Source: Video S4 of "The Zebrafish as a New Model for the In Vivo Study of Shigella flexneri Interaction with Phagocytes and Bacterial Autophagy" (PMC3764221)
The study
The authors inject the human gut bacterium Shigella flexneri into living zebrafish larvae, follow the infection, and film how bacteria and the host's phagocytes (macrophages and neutrophils) interact. They also test the role of autophagy.

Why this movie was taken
It is part of the basic description of bacteria meeting phagocytes. An anaesthetised lyz:dsRed larva, 72 h post fertilization, received a sublethal dose of wild-type Shigella in the bloodstream and the adjacent mesenchyme. Red: neutrophils (dsRed). Green: GFP-expressing bacteria. Macrophages carry no label and can be seen only through green bacteria associated with them. Yellow arrows follow two neutrophils; the white arrow marks a cell the authors identify as a macrophage. Single panel, tail region; in the related figure rostral is bottom right and dorsal top right. Each frame is a confocal projection of 25 planes 2 µm apart, every 2 min 34 s; clock zero is 20 min after injection, and the movie lasts about 2 h 37 min. Scale bar 50 µm.

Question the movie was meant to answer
How do neutrophils, and an unlabelled macrophage, behave towards the injected bacteria, and what happens to the bacteria and the cells over time?

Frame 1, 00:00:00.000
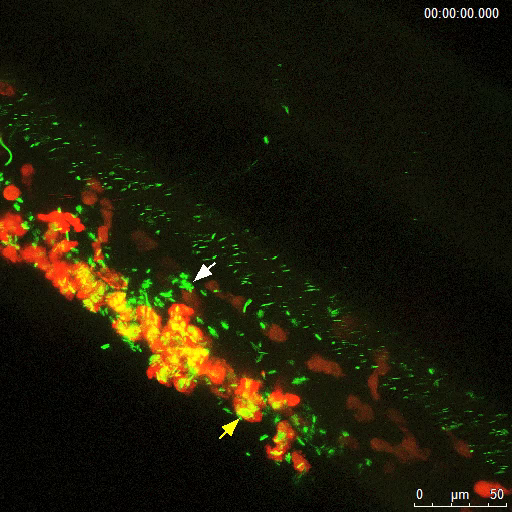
This is the tail of a zebrafish larva, where blood vessels run beside the caudal haematopoietic tissue, a niche that normally holds many neutrophils and macrophages. Macrophages survey blood and tissue, while neutrophils crawl to microbes, engulf them and attack them with granule proteins and oxidants. Shigella lacks flagella, so flow or host cells must carry it. In other systems, its type III secretion system lets it escape phagosomes and kill macrophages, whereas neutrophils usually destroy it. The experiment asks which phagocyte prevails here, and at what cost.

Twenty minutes after injection, the response is well under way. Neutrophils crowd the ventral tissue, and GFP overlaps dsRed so extensively, with rod shapes resolvable in some cells, that many have probably already engulfed several bacteria; the 50 µm projection could also superimpose bacteria lying above or below them. The neutrophil at the yellow arrow is one of these loaded cells. Dimmer neutrophils, deeper or expressing less reporter, sit dorsally with little cargo. Bacteria remain free between cells, and others form a dorsal band of short parallel dashes, probably bacteria carried by blood during scanning. At the white arrow, bacteria cluster without dsRed, consistent with the authors' macrophage, whose outline and health cannot be judged.

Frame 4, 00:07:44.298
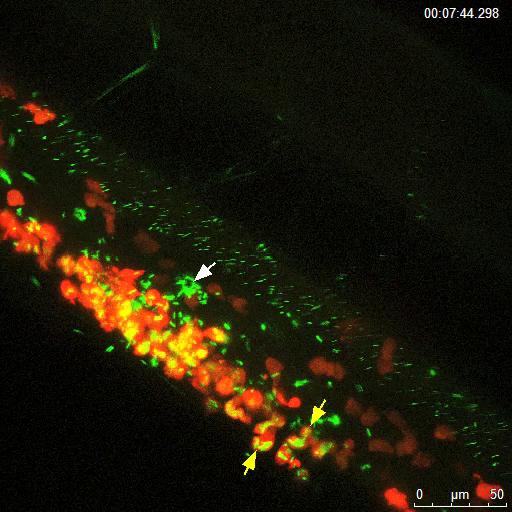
Loaded neutrophils are still crawling, so their bacterial cargo has not yet visibly disabled them. The followed neutrophil shifts rostrally by roughly 20 µm, at about 2–3 µm/min, and its GFP travels with it. That favours engulfed or firmly attached bacteria over chance overlap in projection. The second arrowed neutrophil contains distinct rods, so many bacteria still look intact. Free bacteria thin out among these neutrophils, probably through uptake, though displacement is possible. Bright neutrophils farther caudally rearrange and pack against the ventral cluster, presumably drawn by bacterial products or neutrophil signals, while most dim dorsal neutrophils barely move.

The macrophage at the white arrow stays put. Its bacteria now surround a dark centre, perhaps its nucleus or a vacuole, and a similar dsRed-negative ring farther caudally suggests a second unlabelled phagocyte. Bacteria keep changing position in the dorsal band and along slender dorsal tracks resembling intersegmental vessels, supporting continued transport in blood.

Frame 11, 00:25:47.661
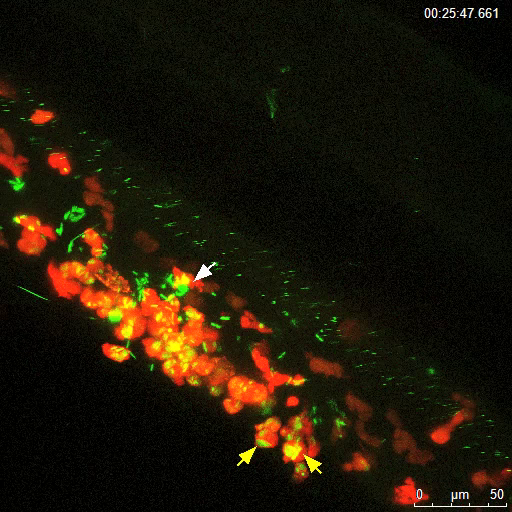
Neutrophils now reach the macrophage as well as the free bacteria. One already brushes the ventral flank of its bacterial cluster at about 18 minutes; the cluster condenses and is bare at 20–23 minutes, and by 25 minutes a neutrophil lies over it, with GFP and dsRed overlapping. It is probably taking bacteria from the macrophage or engulfing a failing cell, though one projection cannot exclude simple overlap, and macrophage death is not shown. The caudal bacterial ring persists and enlarges, strengthening the case for a second unlabelled phagocyte.

Neutrophils are losing bacterial GFP: the GFP-loaded share of dsRed area has fallen from about 40% at the start to 23%. Killing and digestion would do this, although acid phagosomes also quench GFP (PMC6980646) and unloaded arrivals dilute the share. The arrowed neutrophils have stopped travelling and are rounded and loaded, perhaps digesting. Within the main cluster, a smooth, round GFP body about 8 µm wide has persisted since about 15 minutes, perhaps tightly packed bacteria or GFP released by lysed ones. Mobile neutrophils still arrive, while the dorsal band drops to about half its starting number of dashes, which are no dimmer than before, consistent with clearance from blood rather than bleaching.

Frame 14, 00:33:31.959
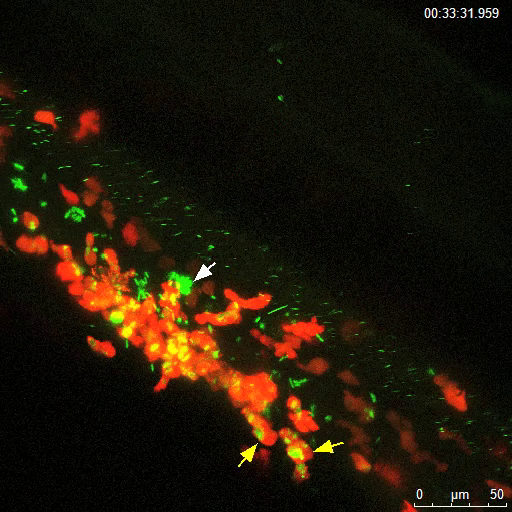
Neutrophils keep probing the infected macrophage without clearing it. The neutrophil lying over it withdraws by about 28 minutes, leaving the GFP cluster intact and dsRed-negative by 31 minutes; another then presses against its ventral side, with some overlap. Contact was brief, although a few bacteria could have been transferred. The macrophage's bacteria now form a dense clump in which single rods are hard to resolve, perhaps because the phagocyte is contracting around them; death remains unproven.

Lightly loaded neutrophils extend and change shape rostral to the macrophage, and one carries rod-shaped GFP, consistent with continuing recruitment and uptake. Contact does not guarantee uptake: a neutrophil crosses a single stationary rod within the outline of the dorsal band at 31 minutes and leaves it bare by 33, unless the two lie at different depths. The caudal arrowed neutrophil elongates after 31 minutes, so stopping did not mean paralysis. Its rostral neighbour stays put, with GFP concentrated in one patch, perhaps a phagosome. The dorsal band holds at about half its starting number of dashes, so blood is partly cleared but still carries bacteria.

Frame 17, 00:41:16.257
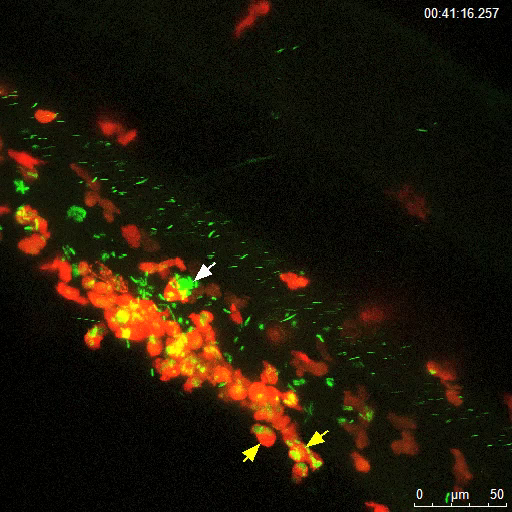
Neutrophils hold prolonged contact with the infected macrophage while still failing to clear it. One stays pressed against its ventral side in every frame, with GFP overlapping its dsRed, and by 41 minutes another stretches out just caudally. This revises the idea that contact is only brief; piecemeal transfer of bacteria is plausible, but the dense clump persists.

The smooth GFP body in the main cluster stands out at 36 minutes, then overlaps dsRed from 38 minutes, so a neutrophil has probably covered or engulfed it. The rod-carrying neutrophil rostral to the macrophage moves ventrally and rounds up at the cluster's edge, adding cargo there.

The caudal arrowed neutrophil shortens again with GFP at one pole; several rounded, loaded bodies now surround its rostral neighbour. Rods in the caudal ring blur together, perhaps through packing or lysis. Lightly loaded neutrophils now move through the dorsal trunk too, while long GFP streaks at 36 minutes suggest bacteria still travel in blood.

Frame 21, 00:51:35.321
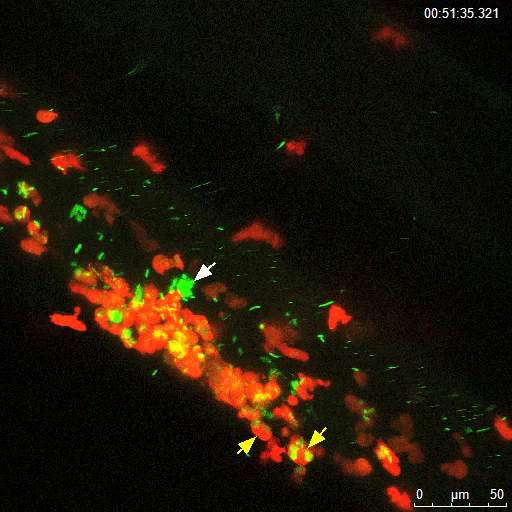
Neutrophils now bridge the gap between the infected macrophage and the ventral cluster. The neutrophil beneath the macrophage flattens against it, and by 49–51 minutes others fill the space behind. Free bacteria thin out there while GFP rods appear within dsRed, consistent with uptake, though projection could contribute. The macrophage's dense core persists, but rods now project from its edge; they may be escaping, being pulled away, or sticking to its surface.

Some bacteria are probably growing. The stationary rod within the outline of the dorsal band, straight at the start, has bent into two short rods joined at one end, as in cell division. A neutrophil crosses it at 49 minutes but leaves it bare by 51.

The smooth GFP body emerges from the dsRed overlap by 44 minutes and stays largely distinct, so the earlier inference of neutrophil engulfment is weakened. Cargo and mobility diverge: the rostral arrowed neutrophil stays rounded around bright GFP patches, whereas an apparently unloaded neutrophil crosses the dorsal trunk rostrally at roughly 8–9 µm/min. Small, round dsRed bodies near the arrowed cells could be neutrophil fragments, but death is not established.

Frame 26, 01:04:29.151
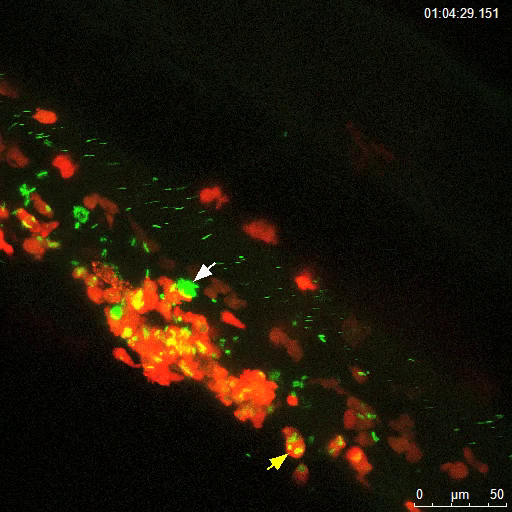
Neutrophils make a clear capture and keep losing cargo fluorescence. A fan of rods between the macrophage and the main cluster, mostly bare until 54 minutes, is covered by dsRed at 56 and stays a compact GFP patch within it through 64 minutes, as expected of engulfment. The rostral followed neutrophil elongates while its GFP falls by about 40% between 51 and 64 minutes, consistent with digestion or acid quenching, so its cargo has not disabled it.

The caudal followed neutrophil still changes shape at 59 minutes, with dim GFP at one end, and is distinct at 62 minutes, but cannot be resolved by 64. It may have lysed, but could equally have merged into the adjoining cluster.

Neutrophils pack tightly at the cluster's rostral end while the space between it and the arrowed cell empties. At the caudal end, a persistent mottled dsRed body may be a vacuolated neutrophil or neutrophil debris inside an unlabelled phagocyte.

The macrophage's projecting rods become less distinct while its dense core remains. dsRed increasingly overlaps its ventral edge, favouring piecemeal stripping over widespread escape. The dorsal band has lost about 70% of its starting dashes, so blood clearance is well advanced but incomplete.

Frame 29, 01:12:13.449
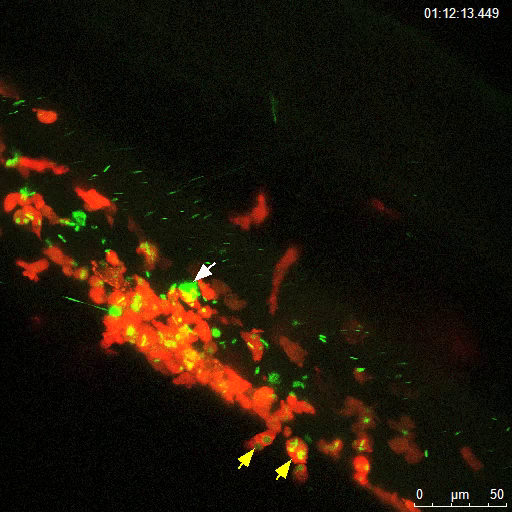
Neutrophils are closing on the infected macrophage from several sides. It is bare at about 67 minutes, but from 70 minutes dsRed overlaps the ventral half of its bacterial clump, leaving a dsRed-negative cap dorsally. Neutrophils are probably engulfing parts of the macrophage or its bacteria, although overlap in depth could look similar, and its death is still not shown.

The caudal followed neutrophil reappears, elongated and with dim GFP, at the cluster's rostral edge. If the authors' arrow marks the same cell, it had merged into the cluster, so the earlier suggestion of lysis is weakened. Its rounded neighbour remains loaded, and neutrophils now nearly bridge the gap between them and the cluster. Dorsal neutrophils stretch as they migrate, so motility remains strong.

The caudal ring compacts as a neutrophil reaches its edge. A GFP strand about 25 µm long beside the smooth body, present only at 72 minutes, could be a moving bacterium smeared during scanning, a filamentous bacterium or a tether.

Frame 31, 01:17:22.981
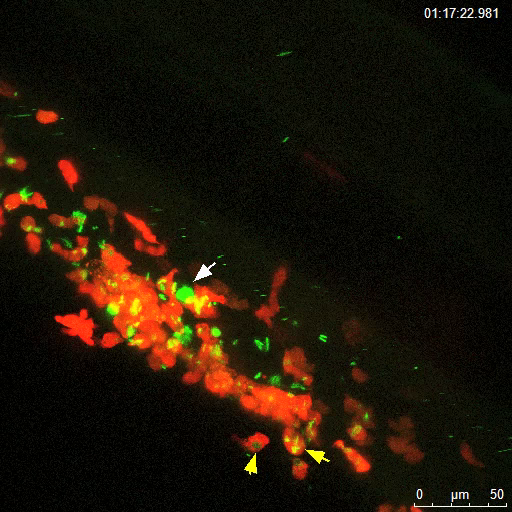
The infected macrophage has probably rounded up while neutrophils work around it. Its bacterial clump sheds most of the dsRed overlap by about 75 minutes and by 77 minutes is a smooth, round GFP body roughly 10 µm across, with no rods resolvable. Rounding alone does not show death: in the authors' companion movie of labelled macrophages (Video S5), an infected one stayed round and labelled for more than an hour and a half before abruptly losing its label. GFP released by lysed bacteria could also look like this. The retained dsRed-negative core argues against wholesale engulfment, but GFP-loaded neutrophils now flank it on both sides, consistent with piecemeal removal.

The main cluster loosens rostrally, and a dsRed-negative GFP patch appears there, either uncovered as neutrophils shifted or left by a lysed one. A compact GFP body also lies bare beside it, with no neutrophil around it. The caudal followed neutrophil separates from the cluster, with a trailing dsRed wisp and dim GFP, while its neighbour stays loaded. A neutrophil ventral to the cluster extends several protrusions, so motility persists. The GFP strand is gone, making a stable tether unlikely. The divided rod within the dorsal band's outline is now two parallel cells, still bare.

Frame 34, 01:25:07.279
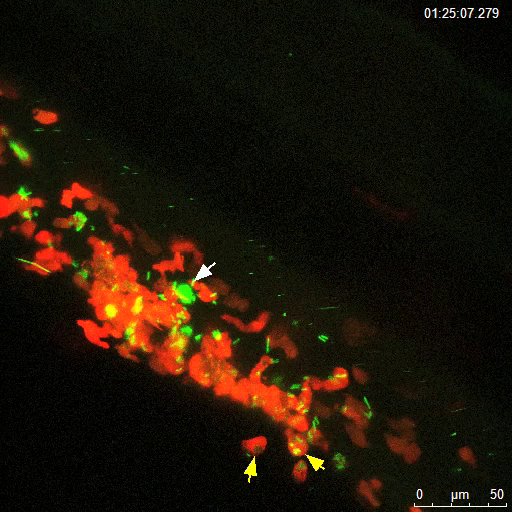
Neutrophils still fail to engulf the rounded macrophage whole, despite repeated contact. One covers its dorsal side at about 80 minutes and then withdraws, leaving the dense GFP core bare; by 85 minutes the loaded neutrophil on its rostral side occupies less space. Rods reappear around the core, so the surroundings are not yet sterile. They may be bacteria released by a failing macrophage or stragglers sticking to it.

Clearance advances elsewhere. The GFP patch exposed in the loosened cluster increasingly overlaps dsRed and shrinks, consistent with uptake; the compact bare GFP body nearby gains a neutrophil at 85 minutes; and neutrophils close around the older smooth body, which overlaps dsRed again. The ventral neutrophil stretches, then contracts beside the cluster, still fully motile. Both followed neutrophils persist, the caudal one rounding up.

A dim, speckled, dsRed-negative GFP body appears just rostral to them, perhaps an unlabelled phagocyte or a neutrophil that lost its dsRed. Caudally, a kinked GFP strand about 20 µm long crosses a neutrophil for one frame. Thin strands of this kind have flashed up several times before, which favours bacteria moving during the scan over filamentous cells.

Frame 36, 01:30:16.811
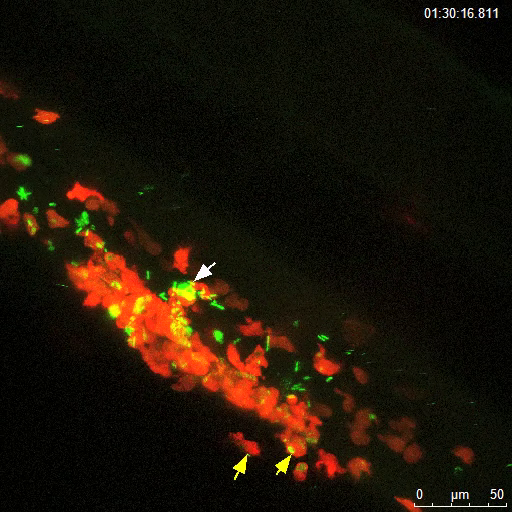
Neutrophils are again working on the rounded macrophage from its ventral side, and this contact is holding. By about 88 minutes dsRed overlaps the ventral half of its GFP core, and at 90 minutes only a dorsal cap is dsRed-negative, while a GFP-speckled bridge joins it to the main cluster. Partial engulfment is plausible, but earlier overlaps reversed, and rods still project rostrally.

The compact GFP body between the macrophage and the rostral cluster shows the same reversibility. It lay bare for some ten minutes before a neutrophil covered it at 85–88 minutes, and it is bare again at 90 with its shape unchanged, so that neutrophil most likely moved off rather than lysed.

Neutrophils reach the speckled GFP body rostral to the followed pair, where dsRed now overlaps the speckles, suggesting uptake. Caudal neutrophils join the main cluster. In the caudal ring, rods are resolvable again, weakening the lysis reading. The caudal followed neutrophil stretches. Its neighbour stays round but has gone from several bright GFP patches to essentially one, with about a third of the GFP it held at 51 minutes, as digestion or acid quenching of engulfed bacteria would produce.

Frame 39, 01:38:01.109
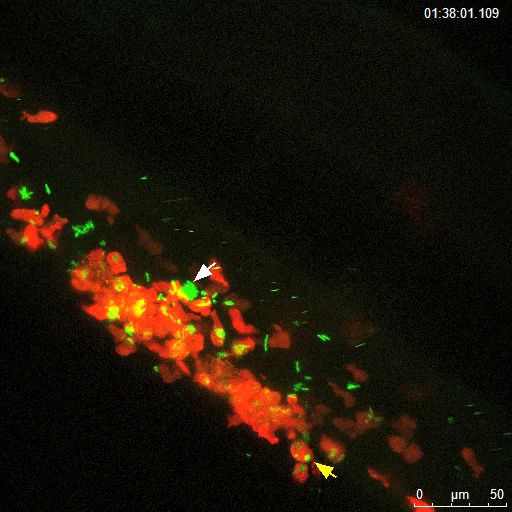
Neutrophils again let go of the rounded macrophage, so the hold that seemed to be lasting was another reversible contact. dsRed covers nearly its whole GFP core at about 93 minutes, then recedes by 95, leaving a smooth, dsRed-negative body about 10 µm wide, with overlap only on its caudal and ventral sides. It may be too large or too sticky to engulf whole; a few rods remain beside it.

Smaller targets fare differently. A neutrophil now wraps the compact GFP body left bare at 90 minutes, consistent with uptake of debris or packed bacteria. Another visits rods dorsal to the rostral cluster at 95 minutes, but they remain at 98, so contact does not guarantee uptake.

The caudal followed neutrophil reaches the cluster's ventral edge at 93 minutes and is then lost from view, having joined the cluster or lysed. The GFP speck left near its last position is a stationary bacterium that was there from the start, not shed cargo, so a neutrophil spent long spells beside it without removing it. Its loaded neighbour elongates, then rounds up. The main cluster thins at its middle, where diffuse, speckled dsRed might indicate damaged neutrophils.

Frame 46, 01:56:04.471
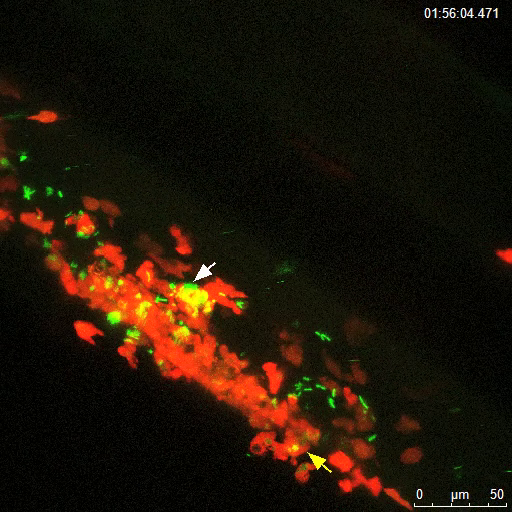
Neutrophils now cover the rounded macrophage in longer bouts, and it may be starting to break up. dsRed overlaps most of it by 1:43, is gone at 1:45–1:48, then covers almost all of it at 1:51. This time the overlap lasts to 1:56, when the smooth GFP body has become a broader, lobed patch with a thin dsRed-negative dorsal cap. Neutrophils could be dividing up the macrophage or its remnant, or gathering over it with their own cargo. The older smooth body is likewise covered and exposed again.

Recruitment still outpaces departure: neutrophils refill the main cluster's thin middle, which argues against lasting damage there, and bright ones line up at its rostral end. The remaining followed neutrophil, round through 1:48, now lies among these arrivals with its much-reduced GFP patch.

A neutrophil reaches the caudal rod clump by 1:43 and at 1:45 its dsRed encircles a block of rods, consistent with engulfment, although rods remain around it. Dorsal to the rostral cluster, rods form an arc, perhaps around an unlabelled phagocyte. The divided rod within the dorsal band's outline keeps lengthening with no neutrophil on it, so bacteria still grow where clearance has not reached.

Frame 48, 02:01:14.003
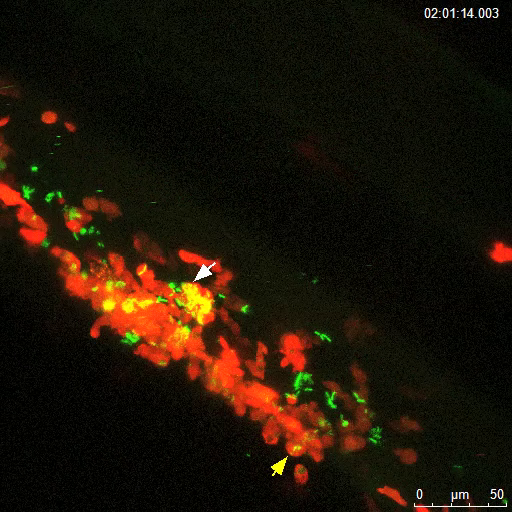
Neutrophils have now kept their hold on the macrophage for about 10 minutes, the longest near-complete cover so far. dsRed closes over the dorsal cap by 1:58, and by 2:01 the smooth GFP body has become mottled and irregular, with short rod-like pieces, as expected if neutrophils are dividing up packed bacteria. Bacteria in neutrophils lying over it would look similar. The older smooth body is also covered again, but a neighbouring patch covered at 1:58 is bare by 2:01, so contacts remain reversible.

Unlabelled phagocytes are probably still active: the rod arc dorsal to the rostral cluster compacts into a clump, and another rod cluster appears farther rostrally. A GFP patch about 20 µm long crosses the dorsal trunk only at 1:58, perhaps a loaded macrophage in a vessel.

The followed neutrophil stays round but holds only about a fifth of the GFP it had at 51 minutes, so most of its cargo has probably been degraded or quenched. The cells lined up beside it have largely gone and the main cluster thins again, so recruitment no longer clearly outpaces departure.

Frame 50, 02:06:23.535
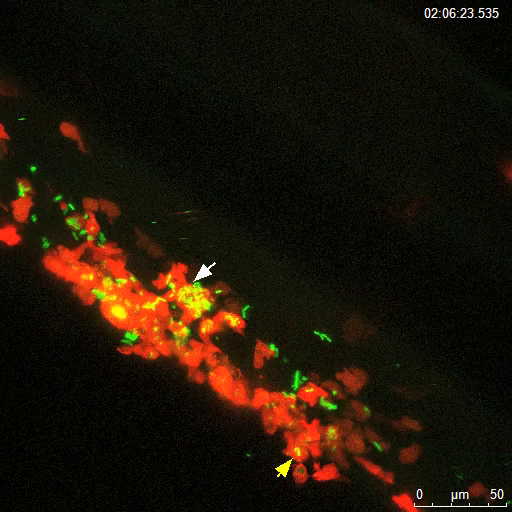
Neutrophils appear to be breaking up the collapsed macrophage. The dense GFP core, still overlapped by dsRed, stretches into a streak about 20 µm long at 2:03, then by 2:06 is a looser patch of rods edged by dsRed-negative bacteria. A neutrophil just rostral now holds GFP, probably cargo taken from here. The smooth body has not re-formed, which favours physical dispersal over simple covering. But resolvable rods are not necessarily live, and some may lie in overlying neutrophils.

In the main cluster, the two bright GFP bodies draw together by 2:03. By 2:06 a single oval body about 10 µm long lies ringed by dsRed, as if a neutrophil has engulfed it.

Neutrophils also overlap the far caudal rod clump by 2:03. Dorsal to the rostral cluster, rods align into a bundle that is overlapped and then bare again, so contact there is incomplete. The farther-rostral rod cluster has already gone, perhaps carried off by a mobile phagocyte. New neutrophils gather beside the followed cell, which keeps its GFP patch, so recruitment continues.

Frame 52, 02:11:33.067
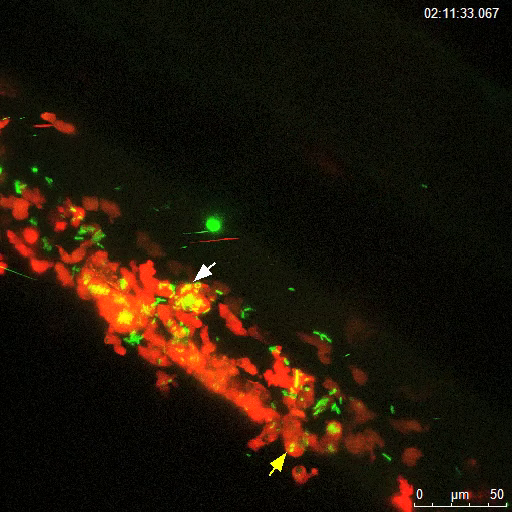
Blood flow has probably delivered a new bacteria-laden cell or remnant to the dorsal band. A smooth, dsRed-negative GFP body about 8 µm wide appears by 2:08 and holds its place through 2:11, beside streaks that suggest moving bacteria and a dsRed-labelled cell or fragment. It could be a rounded macrophage lodged in the vessel that earlier carried the many dashes; its smoothness resembles the rounded macrophage seen earlier, but its identity and viability are unknown.

Neutrophils still cover the original macrophage. Its rods form an elongated patch at 2:08, then by 2:11 a brighter core returns within a dsRed rim. The earlier case for irreversible dispersal is therefore weaker, although piecemeal uptake remains likely.

Rostrally, a long GFP rod is bare at 2:08 but lies within a neutrophil's dsRed by 2:11, consistent with engulfment, while neighbouring rods stay exposed. Neutrophils now form an almost continuous ventral band between the clusters. The followed cell elongates with its small remaining GFP patch at one pole, so its cargo still has not paralysed it.

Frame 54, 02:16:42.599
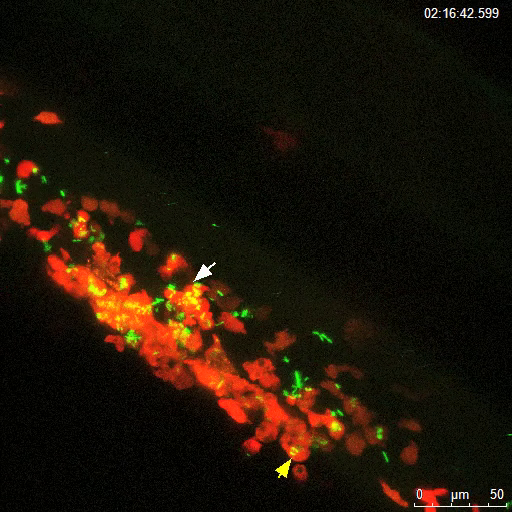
Neutrophils now seem to be dismantling the macrophage. Its core shrinks to a round GFP body about 5 µm wide at 2:14, ringed by GFP-bearing dsRed lobes; by 2:16 no core is resolvable, only separate GFP pieces, mostly within dsRed. A loaded neutrophil now sits just caudal and dorsal to it, perhaps carrying cargo away. This revives the case for piecemeal dispersal, although earlier breakups reversed. In the main cluster, the oval GFP body likewise gives way to several dsRed-overlapped patches, so neutrophils may be dividing or digesting its contents.

Uptake still fails elsewhere. Rostrally, the long rod is bare by 2:14 and stays so, correcting the earlier inference of engulfment. A spiky clump at the main cluster's ventral edge remains exposed despite close neutrophils.

The smooth body in the dorsal band is gone by 2:14, consistent with a cell only briefly lodged in a vessel. The followed neutrophil keeps its GFP patch and rounds up. Dark holes in several neutrophils could be unlabelled nuclei, but in the stationary neutrophil beside the followed cell the hole lies where bright GFP dimmed away over the past hour and a half, so it may be a vacuole whose bacteria have been digested or quenched.

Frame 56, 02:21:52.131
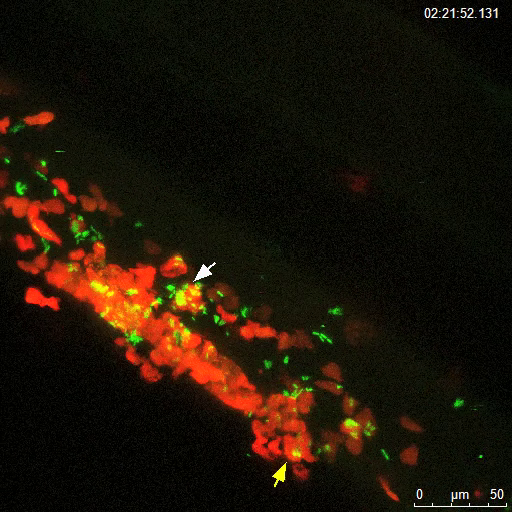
Neutrophils have not finished dismantling the macrophage: they hid a core that survives. A round GFP body about 5 µm wide is distinct again at 2:19, ringed by GFP-bearing dsRed lobes. By 2:21 much of the surrounding dsRed has withdrawn, leaving a compact, uneven GFP patch, partly overlapped on its rostral side, with bare rods at its edges. Its loss at 2:16 was therefore probably masking. The remnant is still smaller than the earlier 10 µm body, which fits slow, piecemeal removal.

Rostrally, dsRed overlaps the long-rod bundle at 2:19; by 2:21 the long rods are gone and only shorter, exposed ones remain, consistent with partial uptake, though they may simply have shifted. Caudally the reverse happens: a loaded neutrophil's strong dsRed largely disappears by 2:19, exposing rods. It may have left or lysed.

A bright neutrophil ventral to the main cluster extends protrusions, then elongates, so motility persists. The followed cell keeps its GFP patch. New GFP clumps appear dorsally at 2:21, possibly blood-borne, so bacteria are not yet cleared.

